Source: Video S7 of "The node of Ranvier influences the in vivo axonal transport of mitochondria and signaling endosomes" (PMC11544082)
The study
The authors expose the sciatic nerve of live, anaesthetised mice and use time-lapse confocal microscopy to follow mitochondria and signalling endosomes inside single axons at the node of Ranvier, a short unmyelinated stretch where the axon is narrower, and in the wider internodes on either side.

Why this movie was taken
It illustrates how mitochondria were tracked by hand (TrackMate plugin), separately for each direction of travel. The mouse is a Mito.CFP transgenic, whose neuronal mitochondria carry the fluorescent protein CFP; the analysis used motor axons supplying the tibialis anterior muscle. Three stacked panels show the same recording in different display colours: A, unprocessed (blue); B, with tracks of anterograde mitochondria, moving away from the cell body (magenta); C, with tracks of retrograde mitochondria, moving towards it (gold). Green dots and lines in B and C are tracks. The node and the proximal and distal sides are not labelled. Frame interval 1.77 s, acquisition 10 min 21 s, playback 20 fps, scale bar 10 µm.

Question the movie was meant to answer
How do mitochondria travelling in each direction move along the axon in and around the node?

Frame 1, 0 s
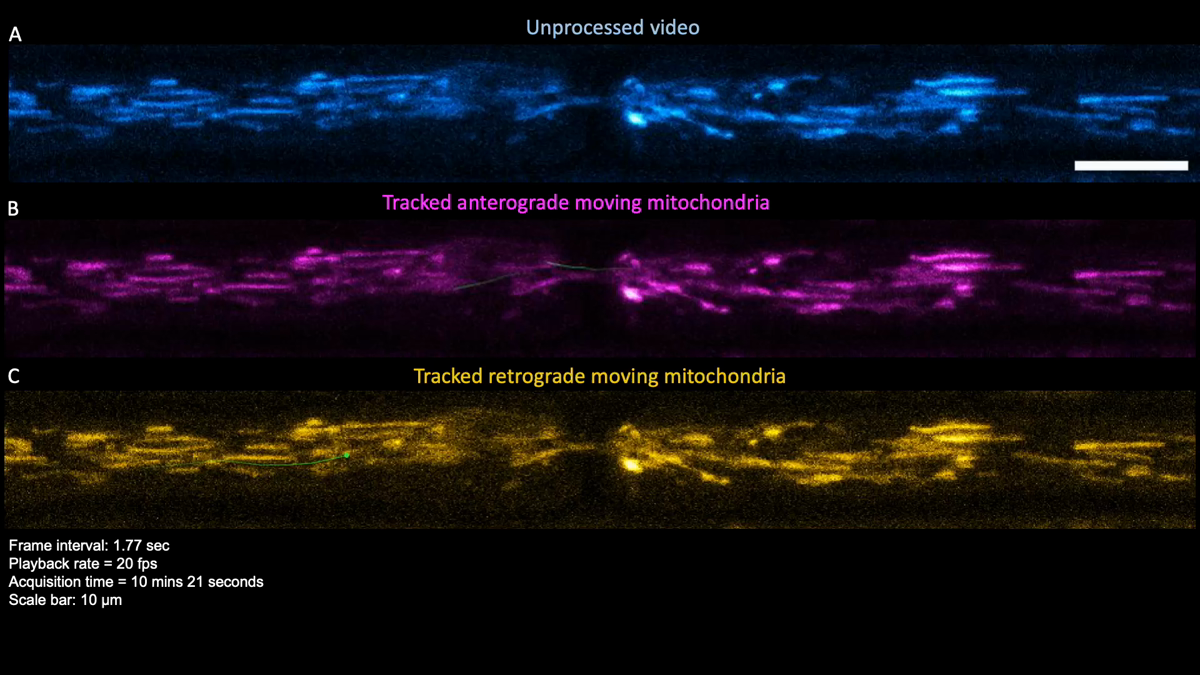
This is one living motor axon, its mitochondria lit by CFP, passing through what is probably a node of Ranvier. Axonal microtubules point their plus ends away from the cell body, so kinesin-1 carries mitochondria anterograde and dynein carries them retrograde, both coupled through Miro and TRAK adaptors. Most axonal mitochondria are normally parked, supplying ATP locally, including for the Na⁺/K⁺ pumps that restore ion gradients after firing. At the node the axon narrows, so cargo must squeeze through a tight cytoskeletal bundle; the recording asks whether movement there differs from the internode, and by direction.

At the start, mitochondria lie as rods a few micrometres long, aligned with the axon and crowded on both sides of a gap of about 4–5 µm crossed by only a thin strand of signal. That gap is the likely nodal constriction. Sodium channels occupy only a narrow ring inside such constrictions, so it probably includes the flanking paranodes as well as the node itself. Bright, rounded mitochondria cluster at just one edge of it, perhaps stalled or docked; a still frame cannot say which.

One retrograde mitochondrion is already marked, in the internode on the side opposite that cluster. Its drawn path leads away from the gap, and if this is the route ahead, the cell body lies that way and the cluster is distal to the node.

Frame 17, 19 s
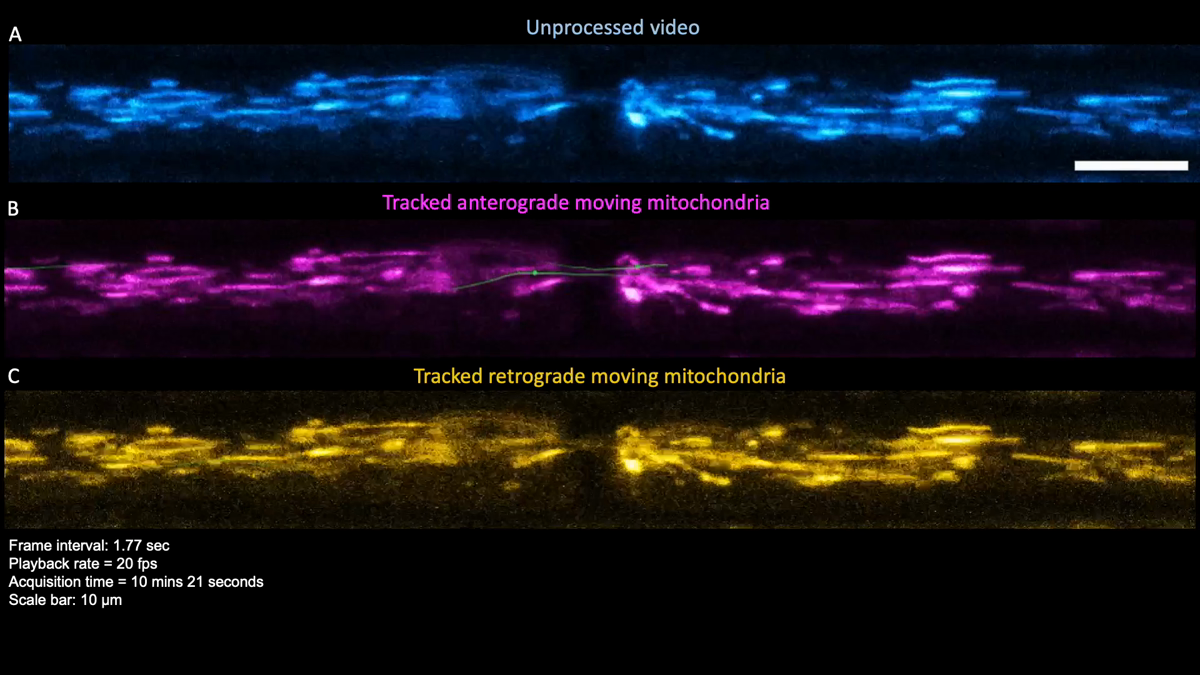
Dynein and kinesin-driven traffic now shows its two directions. The marked retrograde mitochondrion runs away from the gap through the internode, about 18 µm in 14 s (roughly 1.3 µm/s), before its track ends. This supports the earlier orientation: the cell body lies on that side, and the bright cluster sits distal to the node.

Two anterograde mitochondria head the other way. The first enters the gap and reaches its distal edge by about 15 s, at roughly 0.6–0.7 µm/s. It keeps nearly that pace beside the cluster and is now about 2 µm beyond the edge, so it has passed straight through the node without docking there. The second approaches at a similar or slightly higher pace and is now close to the proximal edge. Their paths start apart and converge at the gap, as expected if the microtubule bundle narrows there.

The cluster and most rods stay put, so they are probably anchored. Whether the speed difference reflects motor, location or individual variation cannot be told from three organelles.

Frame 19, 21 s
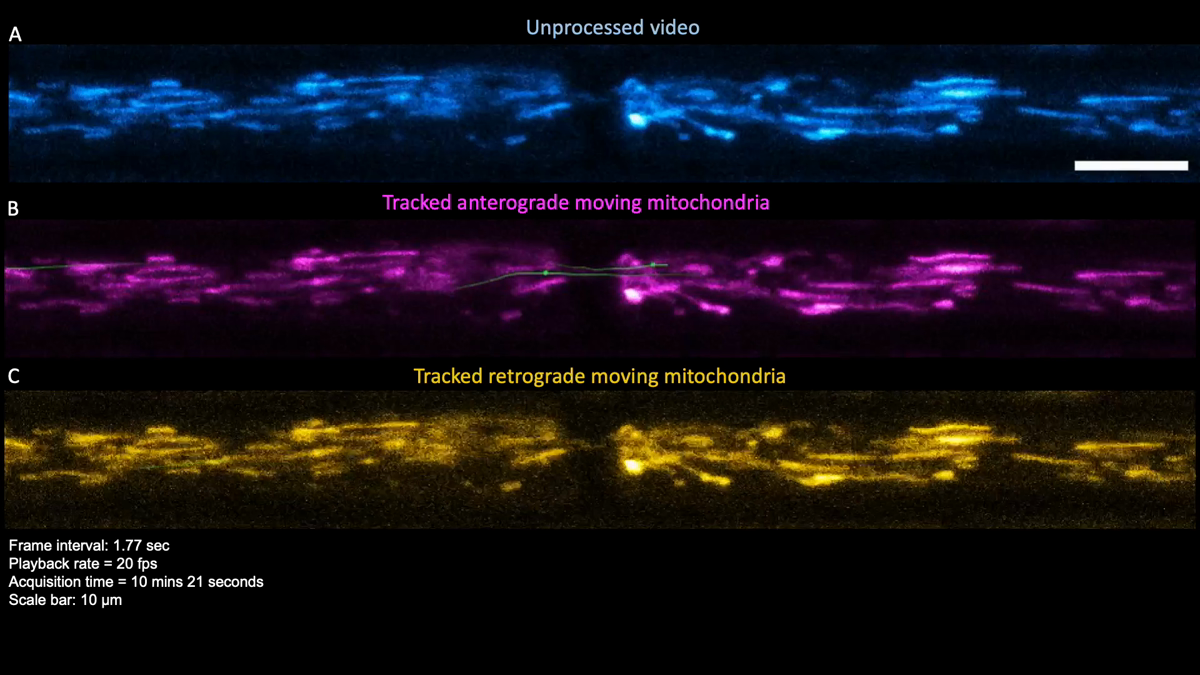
Kinesin is probably still carrying the second anterograde mitochondrion through the last of the proximal internode: its mark advances about 1 µm, roughly 0.5–0.6 µm/s, and has not yet entered the gap. It shows no obvious stall as it nears the constriction, though two seconds is too short to detect modest slowing.

The first anterograde mitochondrion is now more than 3 µm past the gap's distal edge, clear of the bright cluster and about 1 µm short of the end of its drawn route. It has advanced another micrometre or so, keeping the 0.6–0.7 µm/s with which it crossed the node, so neither the constriction nor the parked group made it pause.

Many proximal rods dim or change outline together within one frame, which fits a small focal shift in the living nerve better than coordinated transport. The distal cluster stays in place, still consistent with anchoring.

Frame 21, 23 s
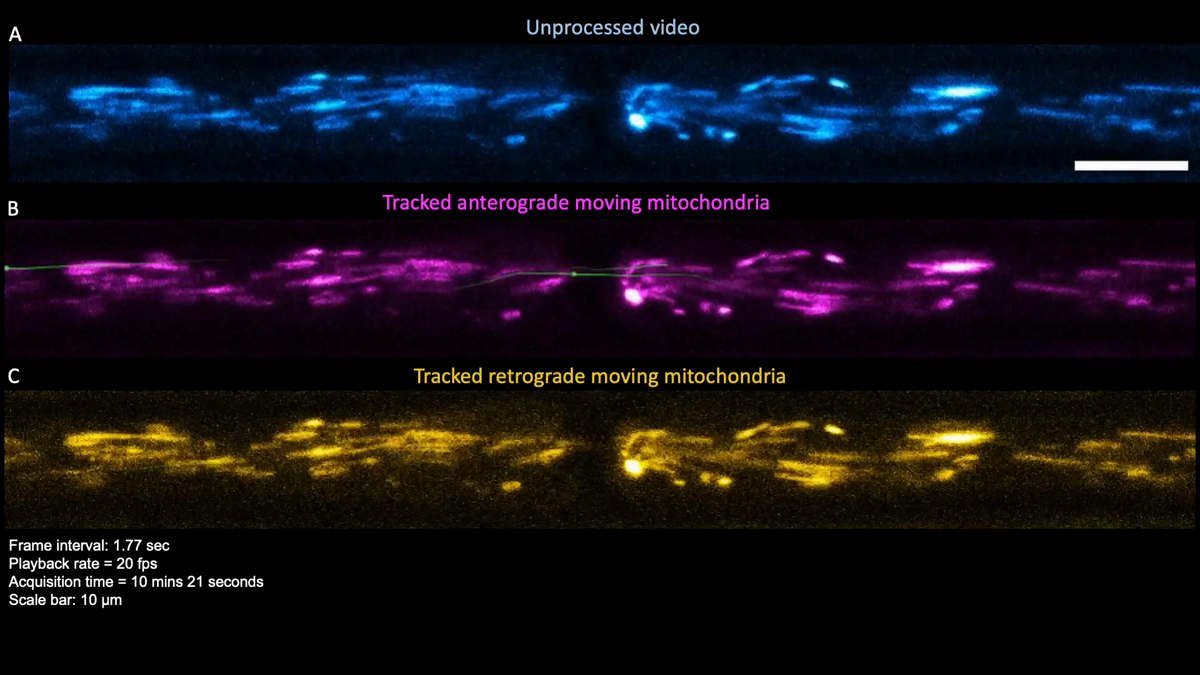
Kinesin has probably now brought the second anterograde mitochondrion to the mouth of the node. Its mark moves about 2.4 µm in two even acquisition steps, from the last proximal rods to just inside the gap. That is roughly 0.7 µm/s, with no sign of stalling at the entrance and no clear change from its earlier pace.

The first anterograde mitochondrion advanced another 1 µm or so to the end of its route before its mark vanished. It was still moving at its usual pace, so it may have docked afterwards or simply become untraceable among its neighbours. A third anterograde mitochondrion is now marked entering from the proximal internode, while no retrograde one is currently marked.

In the distal internode, a curved rod and a bright short mitochondrion appear along one side of the axon, while a rod near the cluster becomes beaded. These changes come in one step along with proximal ones, favouring a shift in focal plane over transport or fission. The cluster remains in place.

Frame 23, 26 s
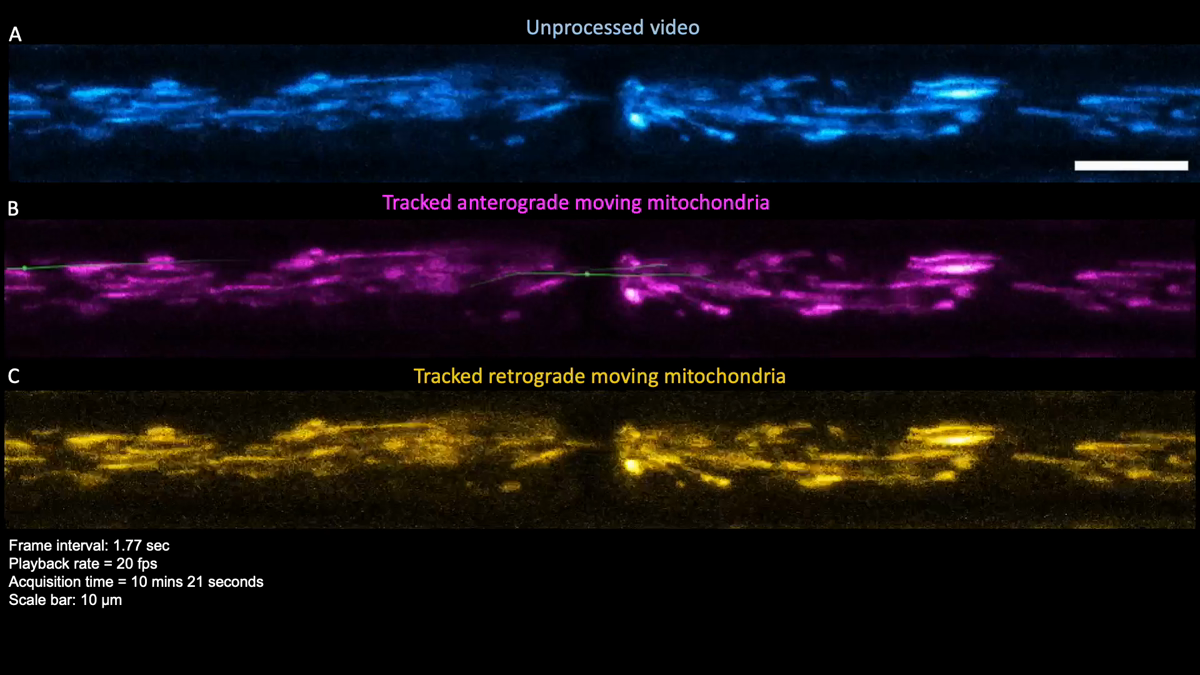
Kinesin-1 is probably still driving the second anterograde mitochondrion through the node. Its mark moves about 1.2 µm further into the gap and sits on a faint, thin rod aligned with the axon, probably the organelle itself. The third, in the proximal internode, advances about 1.6 µm. All of this movement comes in the last step, and the whole image is unchanged before it. That points to a repeated movie frame rather than a shared pause, so the speeds are roughly 0.7 and 0.9 µm/s if only one acquisition interval passed, or half that otherwise. One step cannot show that the node slows transport.

In the distal internode, the curved rod and bright short mitochondrion noted earlier fade together, while long central rods emerge and separate spots near the cluster now look like one oblique rod. This reversal strengthens the focal-shift reading and argues against calling the joining fusion. The distal cluster dims but holds its place, and no retrograde mitochondrion is marked.

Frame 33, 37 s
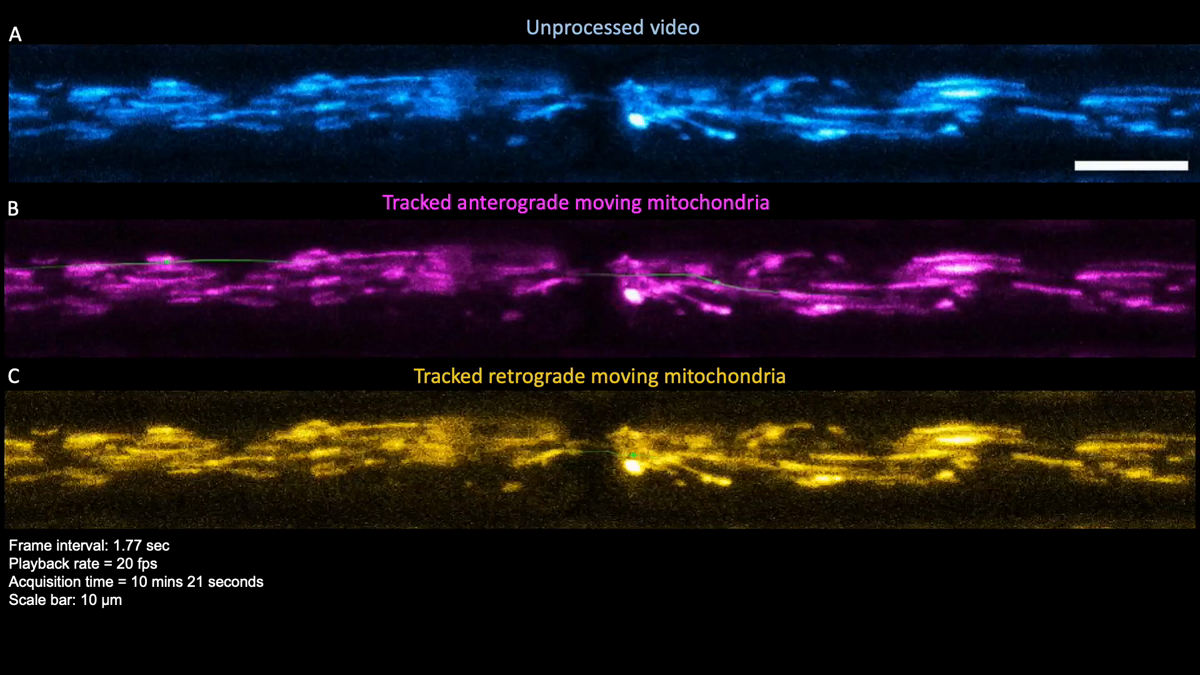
Kinesin-1 has probably carried the second anterograde mitochondrion right through the node and past the distal cluster without docking. Its mark leaves the gap at about 29 s and is now some 8 µm into the distal internode, where its path bends toward other rods as the axon widens. It averaged about 0.7–0.8 µm/s both on its approach and inside the gap, and 0.8–0.9 µm/s beyond it, so this one organelle does not show slowing specific to the node. The third, still in the proximal internode, covers about 12 µm at roughly 1.1 µm/s.

A retrograde mitochondrion, presumably dynein-driven, is now marked just distal to the bright cluster and moves 1–2 µm toward the node's edge, its route pointing into the gap. It may be passing through or newly mobilised from the cluster; the images cannot separate these. The cluster itself stays put, so moving cargo evidently can pass this anchored group.

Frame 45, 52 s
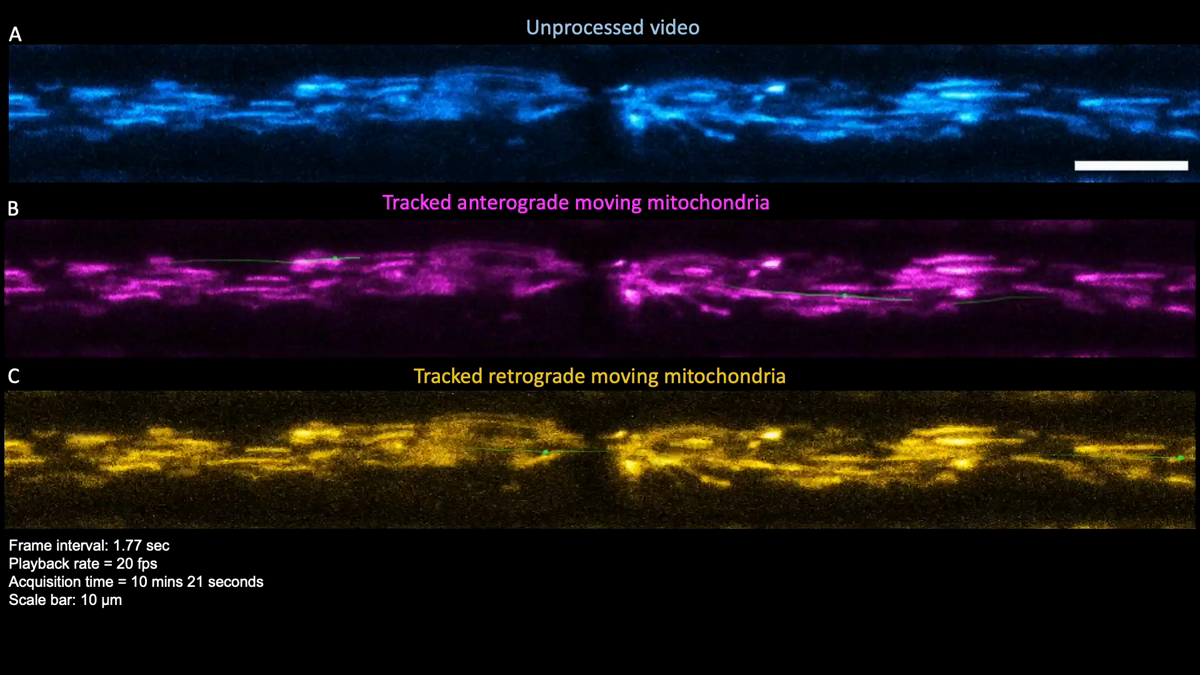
Dynein has probably now pulled the marked retrograde mitochondrion through the node. It creeps only 1–1.5 µm along the distal edge until about 42 s, then crosses the gap and reaches the proximal rods by 52 s, at roughly 0.8 µm/s. The slow phase therefore falls at the entrance rather than in the narrow part. Crowding by parked mitochondria, brief motor disengagement or a start from rest could each explain it. A second retrograde mitochondrion is now marked in the far distal internode.

Anterograde traffic is also uneven away from the node. The third mitochondrion runs at about 1.2 µm/s along open axon, then slows to about 0.7 µm/s on reaching a dense group of rods. The second averages about 0.75 µm/s as it continues distally. Slowing is thus not unique to the node.

The distal cluster dims while arched rods beside the proximal edge of the gap sharpen, which again fits a focal drift better than dispersal.

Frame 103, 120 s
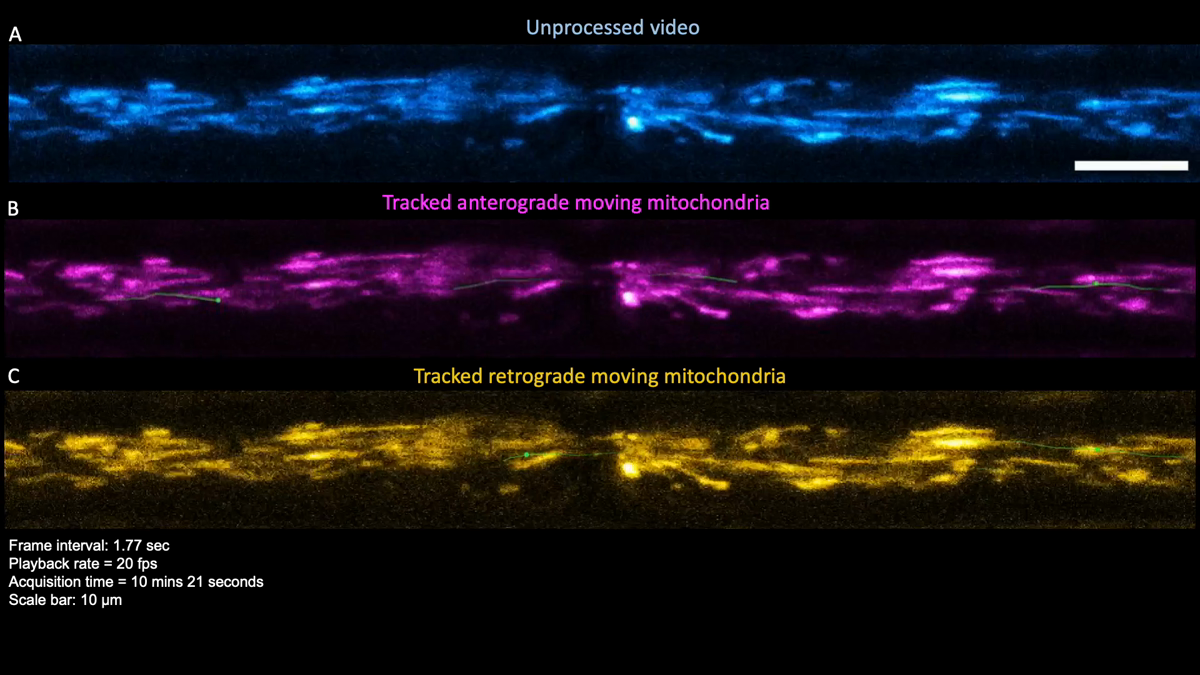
Kinesin probably brings a further anterograde mitochondrion through the node, and this one does lose speed there. It covers about 12–13 µm of proximal internode at 1.1 µm/s, averages 0.75 µm/s over the stretch that ends inside the gap, then 0.5–0.6 µm/s while passing the distal cluster. Its track then ends, so it may have stopped or simply become untraceable.

Two more retrograde mitochondria, presumably pulled by dynein, leave the gap at about 0.7 µm/s. The later one approached from the distal internode at the same pace, so the narrow bundle does not slow every cargo, and the hesitation seen in the earlier retrograde mitochondrion is not obligatory. Stops also happen far from the node: another retrograde mitochondrion enters the distal internode at about 1 µm/s, then stands still for about 9 s (96–105 s) just distal to the bright distal group before moving on. An anterograde mitochondrion threads that group at 0.3–0.4 µm/s, then roughly doubles its speed in clearer axon.

Within the group, a compact bright mitochondrion takes on a hooked outline while neighbouring rods brighten or fade, so tilting or focal drift fits better than reshaping. The node-edge cluster stays anchored.

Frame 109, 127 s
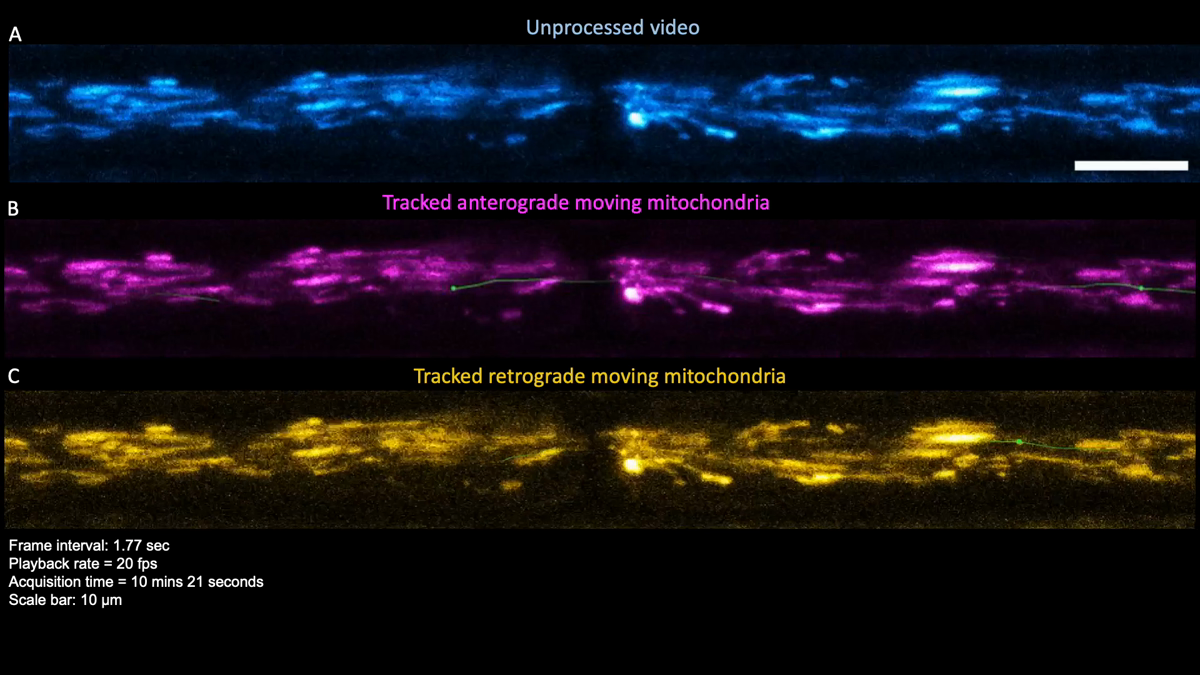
Kinesin and dynein probably move two mitochondria past each other in the distal internode. At 120 s their marks lie almost side by side along the axon, then separate: the retrograde one covers about 7 µm at 1 µm/s, the anterograde one about 4 µm at 0.6 µm/s. They therefore pass without an evident mutual block, probably on neighbouring microtubules, and direction, speed and cargo size are confounded in a single pair.

The retrograde mitochondrion that had left the node slows to about 0.4 µm/s among the proximal rods, and its mark disappears after about 125 s. Slowing beyond the gap again suggests local crowding or docking, although lost visibility could also end a track. A new anterograde mitochondrion is now marked about 12 µm proximal to the node, its route leading into the gap.

Distal to the node, a compact mitochondrion is replaced by a long arched rod as haze in the proximal internode fades, so focal drift fits better than elongation. The bright cluster remains anchored.

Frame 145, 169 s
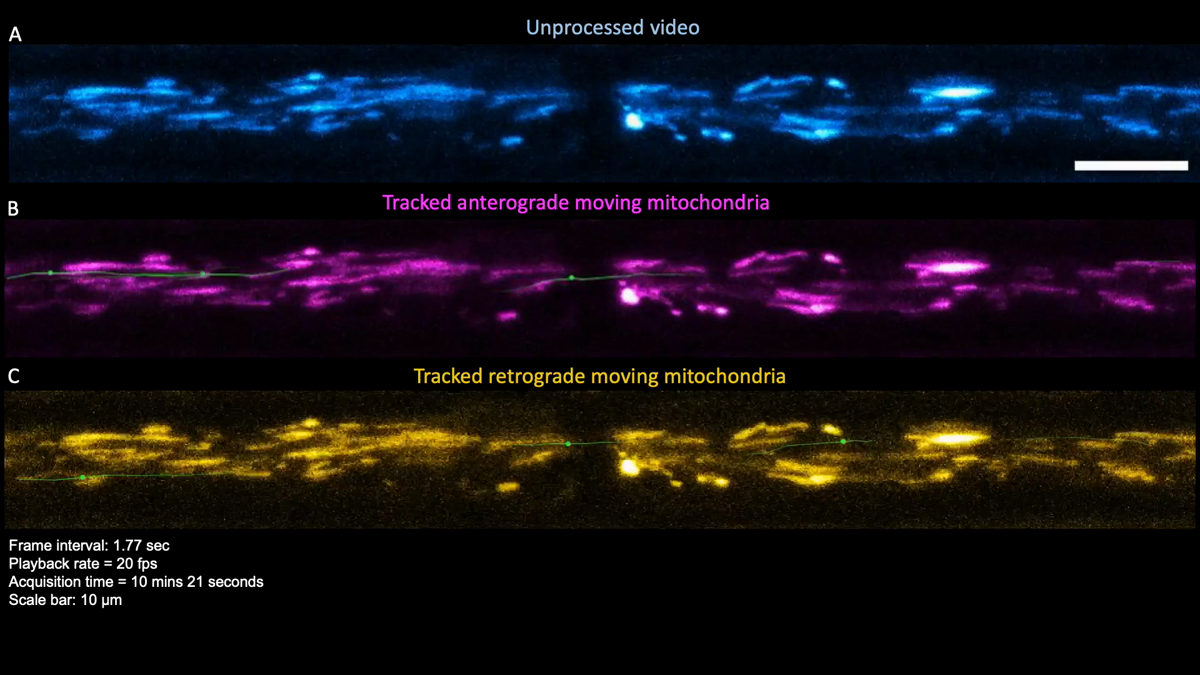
Kinesin and dynein have probably brought two mitochondria to the same point at the node's proximal edge. The retrograde one crosses the gap at a steady 0.5–0.6 µm/s. The anterograde one approaches at about 0.9 µm/s, slows to 0.5 and then almost stops for two to three seconds (about 165–167 s) at the gap's proximal edge, and at 169 s their marks lie almost level along the axon. Opposing traffic in the narrow bundle could hinder one of them, but motor detachment or local tethering would look the same.

The constriction alone does not impose such slowing: the anterograde mitochondrion marked at 127 s passed through at about 1 µm/s, as fast as on its approach, and went on at 0.8 beyond it.

In the internodes, one retrograde mitochondrion stops twice, for about 5 s at the bright distal group and about 7 s just proximal to it, then resumes at 0.4 µm/s, while another accelerates from 0.8 to 1.2 µm/s toward the cell body.

The anchored cluster stays. Distal rods fade or break into spots as haze clears throughout, favouring focal shift over fission.

